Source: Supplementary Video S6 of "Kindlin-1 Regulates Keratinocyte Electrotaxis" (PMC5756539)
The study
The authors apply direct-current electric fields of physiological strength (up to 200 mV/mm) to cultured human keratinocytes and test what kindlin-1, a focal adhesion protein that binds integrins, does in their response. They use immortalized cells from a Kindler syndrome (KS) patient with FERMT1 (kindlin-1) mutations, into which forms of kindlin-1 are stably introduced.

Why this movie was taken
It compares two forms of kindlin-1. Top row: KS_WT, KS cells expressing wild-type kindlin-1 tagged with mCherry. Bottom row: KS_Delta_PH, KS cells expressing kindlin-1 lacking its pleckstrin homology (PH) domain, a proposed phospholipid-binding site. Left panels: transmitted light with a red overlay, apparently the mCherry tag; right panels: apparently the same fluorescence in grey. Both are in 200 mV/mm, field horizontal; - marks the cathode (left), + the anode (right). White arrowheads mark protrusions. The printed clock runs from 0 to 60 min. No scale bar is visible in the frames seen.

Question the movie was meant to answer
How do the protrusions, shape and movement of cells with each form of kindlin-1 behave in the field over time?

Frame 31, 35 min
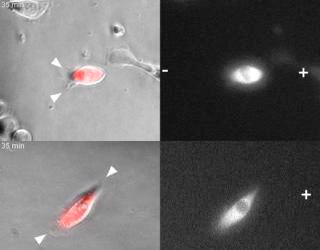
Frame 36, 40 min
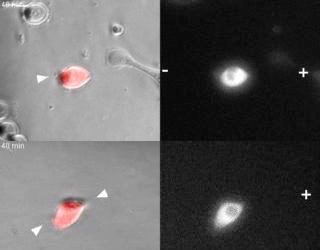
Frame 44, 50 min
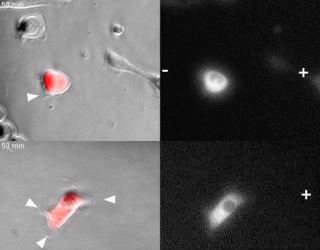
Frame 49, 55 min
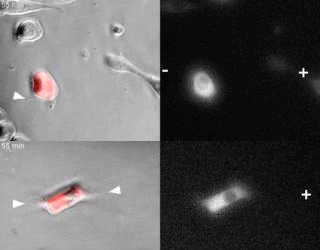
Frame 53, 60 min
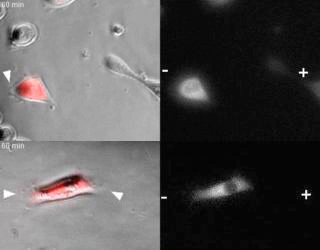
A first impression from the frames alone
The ΔPH cell's cathodal end keeps advancing while its body stalls; the anodal end cancels the gain by growing back. Frames: judged by eye, the cathodal end of the tagged body lies further toward the cathode at almost every step from 35 to 60 min, with its largest gains at 50-60 min. The anodal end collapses cathodally until about 45 min, then extends anodally again, so the nucleus and body centre barely move along the field. The earlier notes called this a stall and a failure to choose a front. Inference: this cell may read the field direction and build a cathodal front, but fail to keep the opposite side quiet. The PH domain would then matter for silencing or releasing the rear (for example by excluding active integrin or Rac signalling there) and not for sensing direction. Measuring only the cell centre would hide this. Known: directed migration needs both a promoted front and a suppressed, contractile rear. It is one cell, and a stretching cell with two anchors also pushes its ends apart.

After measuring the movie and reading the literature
Mutant skin cell stretches both ways in field
One skin cell carrying kindlin-1 without its lipid-binding domain first moved towards the negative pole, then from 45 to 60 minutes lengthened at both ends while turning and shifting sideways; two of three other kindlin-defective cells also became two-ended, so the movie does not show that this domain silences the cell's rear.

What cannot be tested comes first: there is one ΔPH cell, none in the other five movies, no field-off ΔPH recording and no reporter of integrin, Rac or myosin at the two ends. Any cause remains inference.

The first reader proposed that a keratinocyte whose kindlin-1 lacks the PH domain still builds a cathodal front but fails to quiet the opposite end. The movements of the ends are partly as described. In 13 distinct images, without drift, the cathodal end advances at 7 of 7 steps from 25 to 60 min, though at only 9 of 12 over the hour (p = 0.07). The anodal end withdraws until 45 min, then extends again. In the one wild-type cell both ends move cathodally at 12 of 12 steps.

The stall is misdescribed. From 25 to 45 min the centre travels 28 px cathodally, against 36 px in wild type, and from 35 to 45 min the anodal end retracts faster than the cathodal end advances: the rear works then. Only from 45 min does the centre stop along the field, while the cell moves 24 px across it and turns from 39° to 75°. The ends then separate by 12 and about 10 px, roughly half through rotation. Measured from the nucleus, however, the cathodal side grows 15-16 px and the anodal side about 6 px, which favours the first reader. From 10 to 25 min both ends had moved the other way.

A two-ended late shape also appears in 2 of 3 kindlin-defective cells in Video S3, one without kindlin-1 and one with the integrin-binding mutant; the third stays rounded. A wild-type cell there lengthens too but keeps moving cathodally. So the shape does not need the ΔPH protein, and lengthening alone is not a kindlin defect.

The paper shows this cell with protrusions marked at both ends (Figure 6b) and plots pole-split counts (Figure 6f-h). By eye, ΔPH has about 195 cathodal and 310 anodal pseudopods, against about 300 and 160 in wild type: the front is weakened as well. In KS and KS_MT the active β1 integrin is lost at the front and not raised at the back (Figure 5c; ΔPH not stained). The authors propose front stabilisation by the PH domain; kindlin-2 ΔPH has weak membrane recruitment and adhesion.

I infer unstable protrusion from weak kindlin function (about 75%). A rear-silencing role is not excluded, since anodal counts rise and some directedness remains. Tracking both ends, as done for chemical cues in Dictyostelium, in the authors' other ΔPH recordings would test it.

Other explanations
1. Intact field sensing and cathodal front with a rear not silenced (first reader): about 12%. For: 7 of 7 cathodal steps from 25 min; larger cathodal growth relative to the nucleus; anodal pseudopods roughly doubled in Figure 6f; residual directedness. Against: cathodal pseudopods also fall (about 300→195); the cathodal end moved anodally in 10-25 min; from 35 to 45 min the anodal end retracts 16 px while the cathodal end gains 10 px, so the rear works then; two-ended shapes occur without the ΔPH protein.
2. Two-anchor stretching and turning towards the field axis: a large part of the 45-60 min change (rotation alone 13 of 31 px). Compatible with the best reading.
3. Field-independent shape fluctuation: about 10%, untestable without a field-off ΔPH movie.
4. Display scaling (background changes at 0, 30 and 60 min): under 3% as the cause, since brightfield agrees.

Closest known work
Nearest: PMC5756539 (source, opened): same cell, two-ended protrusion pictured, pole-split counts plotted. Left as new: only the time course of the two ends in one cell, and an untested rear-silencing idea.
PMC5863766 (opened, passages): Dictyostelium; separates front and rear margin movement in chemical cues. Same measuring idea; no kindlin, no field.
PMC8201722 (opened, passages): Dictyostelium electrotaxis; PTEN and myosin II go to the rear, cited work has myosin II suppressing rear pseudopods. Same concept, other molecule and organism.
PMC8149821 (opened, passages): kindlin-2 ΔPH loses membrane recruitment, focal adhesion accumulation and integrin-mediated adhesion. General loss of function; no polarity or field test.
PMC3679067 (opened, passages): kindlin-1-deficient keratinocytes have rapid adhesion turnover and shape changes; kindlin-1 is concentrated in retraction fibres. No PH deletion, no field.
PMC10881163 (not opened, abstract in search): trailing-edge Cdc42 in persistent keratinocyte migration; no kindlin.

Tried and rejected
Stage drift: none. Threshold or contrast as the source of end movement: rejected by thresholds and brightfield. Repeated frames as time points: only the 13 distinct images used. ΔPH specificity of the two-ended shape: not upheld, but only 2 of 3 other kindlin-defective cells show it. The earlier wording "2 of 2" left out the second, rounded KS cell and is withdrawn; "nearly symmetric" is kept only for dish coordinates. S3 brightfield end positions are rough: contours miss thin processes, and in KS_MT at 50 min and KS_WT an arrowhead is included. Videos S1, S2, S4 and S5 viewed, no ΔPH, ends not measured. Seven searches found no separate tracking of both ends in a kindlin PH mutant; that is not proof of absence.

